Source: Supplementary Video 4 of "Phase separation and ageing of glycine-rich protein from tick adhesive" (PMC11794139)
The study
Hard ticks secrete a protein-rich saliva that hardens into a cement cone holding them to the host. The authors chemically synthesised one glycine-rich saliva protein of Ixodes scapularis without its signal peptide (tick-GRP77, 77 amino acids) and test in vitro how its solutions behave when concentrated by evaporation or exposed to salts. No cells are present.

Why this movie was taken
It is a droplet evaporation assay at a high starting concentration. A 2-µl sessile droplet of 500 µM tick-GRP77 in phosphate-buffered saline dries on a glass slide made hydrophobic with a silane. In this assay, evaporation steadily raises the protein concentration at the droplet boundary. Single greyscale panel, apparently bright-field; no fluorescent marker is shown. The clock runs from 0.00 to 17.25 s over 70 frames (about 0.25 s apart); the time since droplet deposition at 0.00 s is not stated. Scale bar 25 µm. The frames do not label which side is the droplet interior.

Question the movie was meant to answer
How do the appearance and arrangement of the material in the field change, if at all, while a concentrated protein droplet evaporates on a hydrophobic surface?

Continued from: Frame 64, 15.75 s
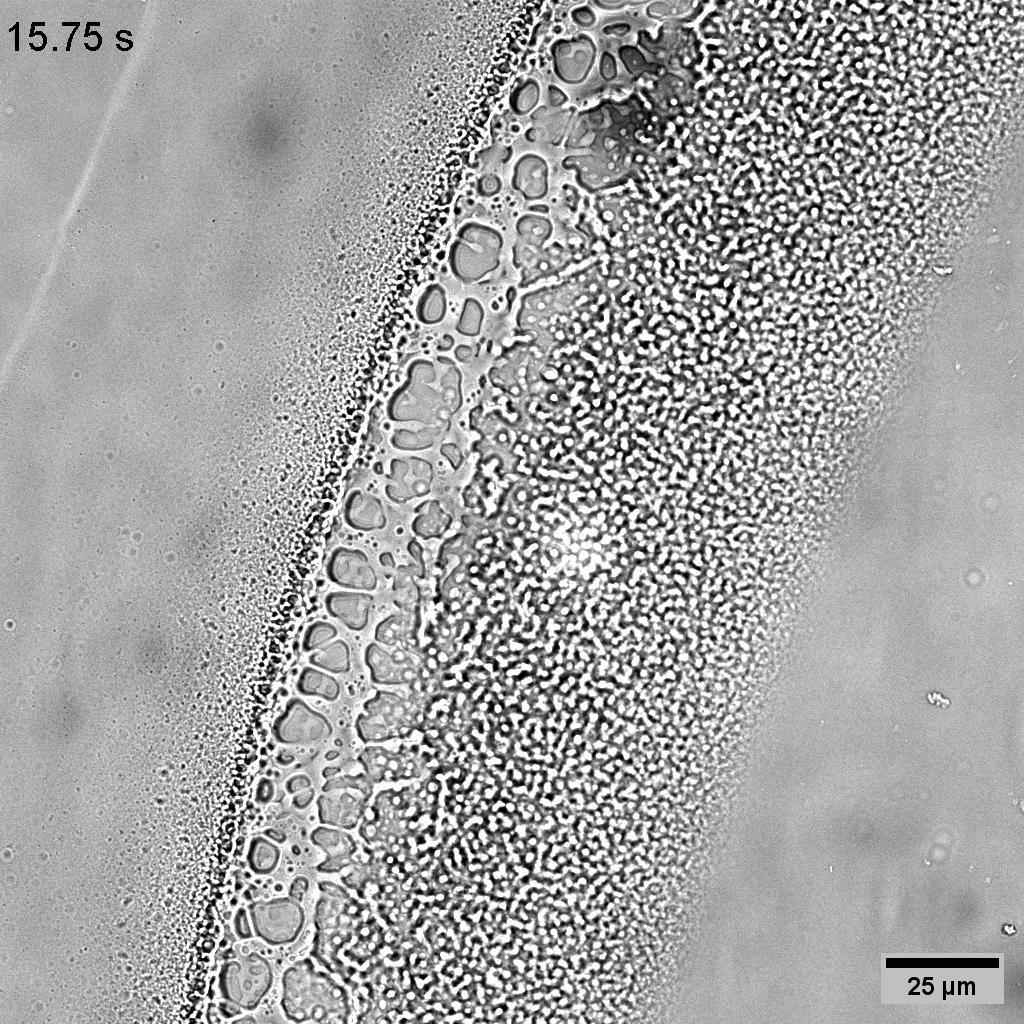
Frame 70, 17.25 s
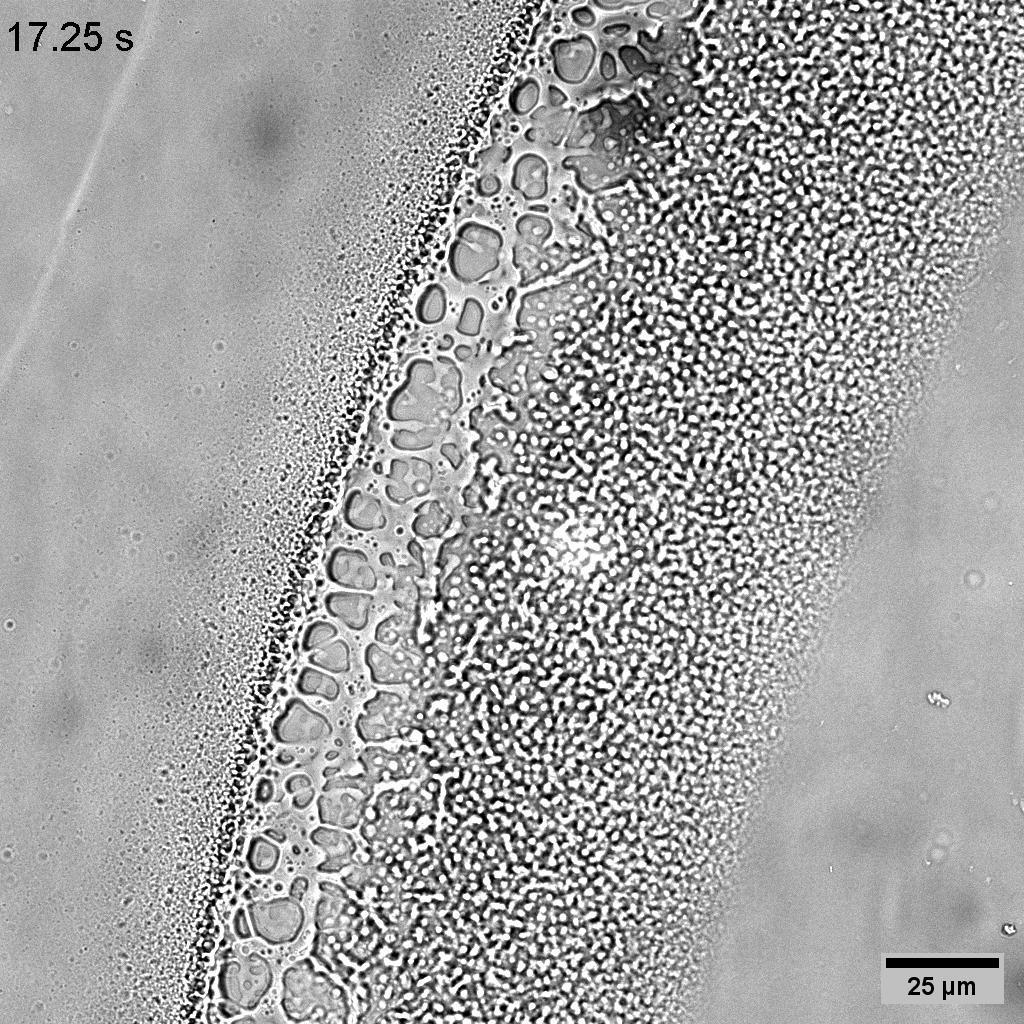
The protein is still demixing as the movie ends: the diffuse front gains another 6 µm in 1.5 s, again about 4 µm/s, and the separated zone is now roughly 115 µm wide behind a fixed beaded margin. An elongated speck that the front had just reached, probably stuck to the glass, is now lost among new grains. Smooth solution still lies ahead, so evaporation has probably not yet exhausted the material able to separate.

Where the granular zone meets the pockets, the rows of grains that had already joined into bright walls stay in place with little change. Beside them, more grains sit as isolated round bodies in smooth surroundings. This fits a condensed phase still fluid enough to round up, collecting along the boundary of the older network and leaving dilute solution between the grains.

Pockets and partitions near the beads barely change, and their outward creep is almost over, so the oldest protein looks kinetically arrested, perhaps by gelation or adhesion to the glass. Whether it has hardened as cement does, this movie cannot show.

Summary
Many weak contacts between flexible glycine-rich chains, strengthened by crowding and salt, probably let tick-GRP77 separate into protein-rich and dilute phases as water leaves. At 0.00 s a textured band about 45 µm wide already lay inside a beaded margin. That margin is probably the inner edge of a concentrated protein ring, because a thin line about 70 µm farther out looks like the contact line, as in the study's labelled, more dilute droplet. The band's diffuse front crossed fresh, smooth solution at about 3 µm/s early and 4–5 µm/s after 6.75 s, and the band reached roughly 115 µm by 17.25 s. Grains behind the front drifted outward at about 0.2–0.3 µm/s, against its direction, so a threshold being crossed explains the advance better than material being pushed inward.

Behind the front, grains thickened and joined into winding strands within about 5 s, then nearly stopped coarsening. Much of the older half of the original band became smooth pockets in a continuous network by 4.50–9.00 s. Later conversion was slower and local, with rows of grains fusing into walls by about 9.75–13.50 s. Older domains crept outward 1–3 µm but mostly kept their shapes, suggesting viscous, gelled or glass-bound material. The network is probably protein-rich and the pockets dilute, but neither is labelled.

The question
The movie clearly answers how appearance and arrangement change. Smooth solution becomes fine grains, then winding strands; nearer the beads, rounded or irregular pockets and walls replace granular texture; outside the beads, smooth material fills with specks. The textured zone grows about 2.5-fold, with the youngest material at its inner front. Frames at 0.00, 4.50, 9.00, 13.50 and 17.25 s show this. It only partly answers what the material is: joining and wall smoothing suggest viscous liquid phases, but unlabelled contrast cannot exclude gel, aggregate or salt effects. The onset precedes the clock and drying continues beyond it, so neither the threshold nor the final state, including hardening, is shown.

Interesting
Fine specks multiply outside the beads, sparse at 0.00 s, spreading mainly between 6.75 and 13.50 s, and about 22 µm wide at the end. In the labelled droplet the same specks arise inside the fluorescent protein ring, so they are probably dilute droplets forming within dense protein, as slow diffusion during a composition change produces in other condensates (PMC9908939). That they increase is certain; their composition is not. Labelled protein at this concentration would test it.

Older domains are slow rather than fully frozen: two neighbouring pockets about 12 µm from the beads, clearly separate at 9.00 s, are nearly joined by 17.25 s, the partition between them thinned to a faint line. I am moderately confident. Photobleaching recovery or particle tracking at different distances from the beads would test ageing.

A few blurred, ring-like particles in the smooth solution drift about 3–4 µm toward the beads, at a speed close to that of the grains, while similar rings outside stay still. Together these support weak outward flow that could feed protein to the boundary, and an outer ring that is immobile. Confidence is high for the grains and moderate for the rings; tracer beads would measure the flow.

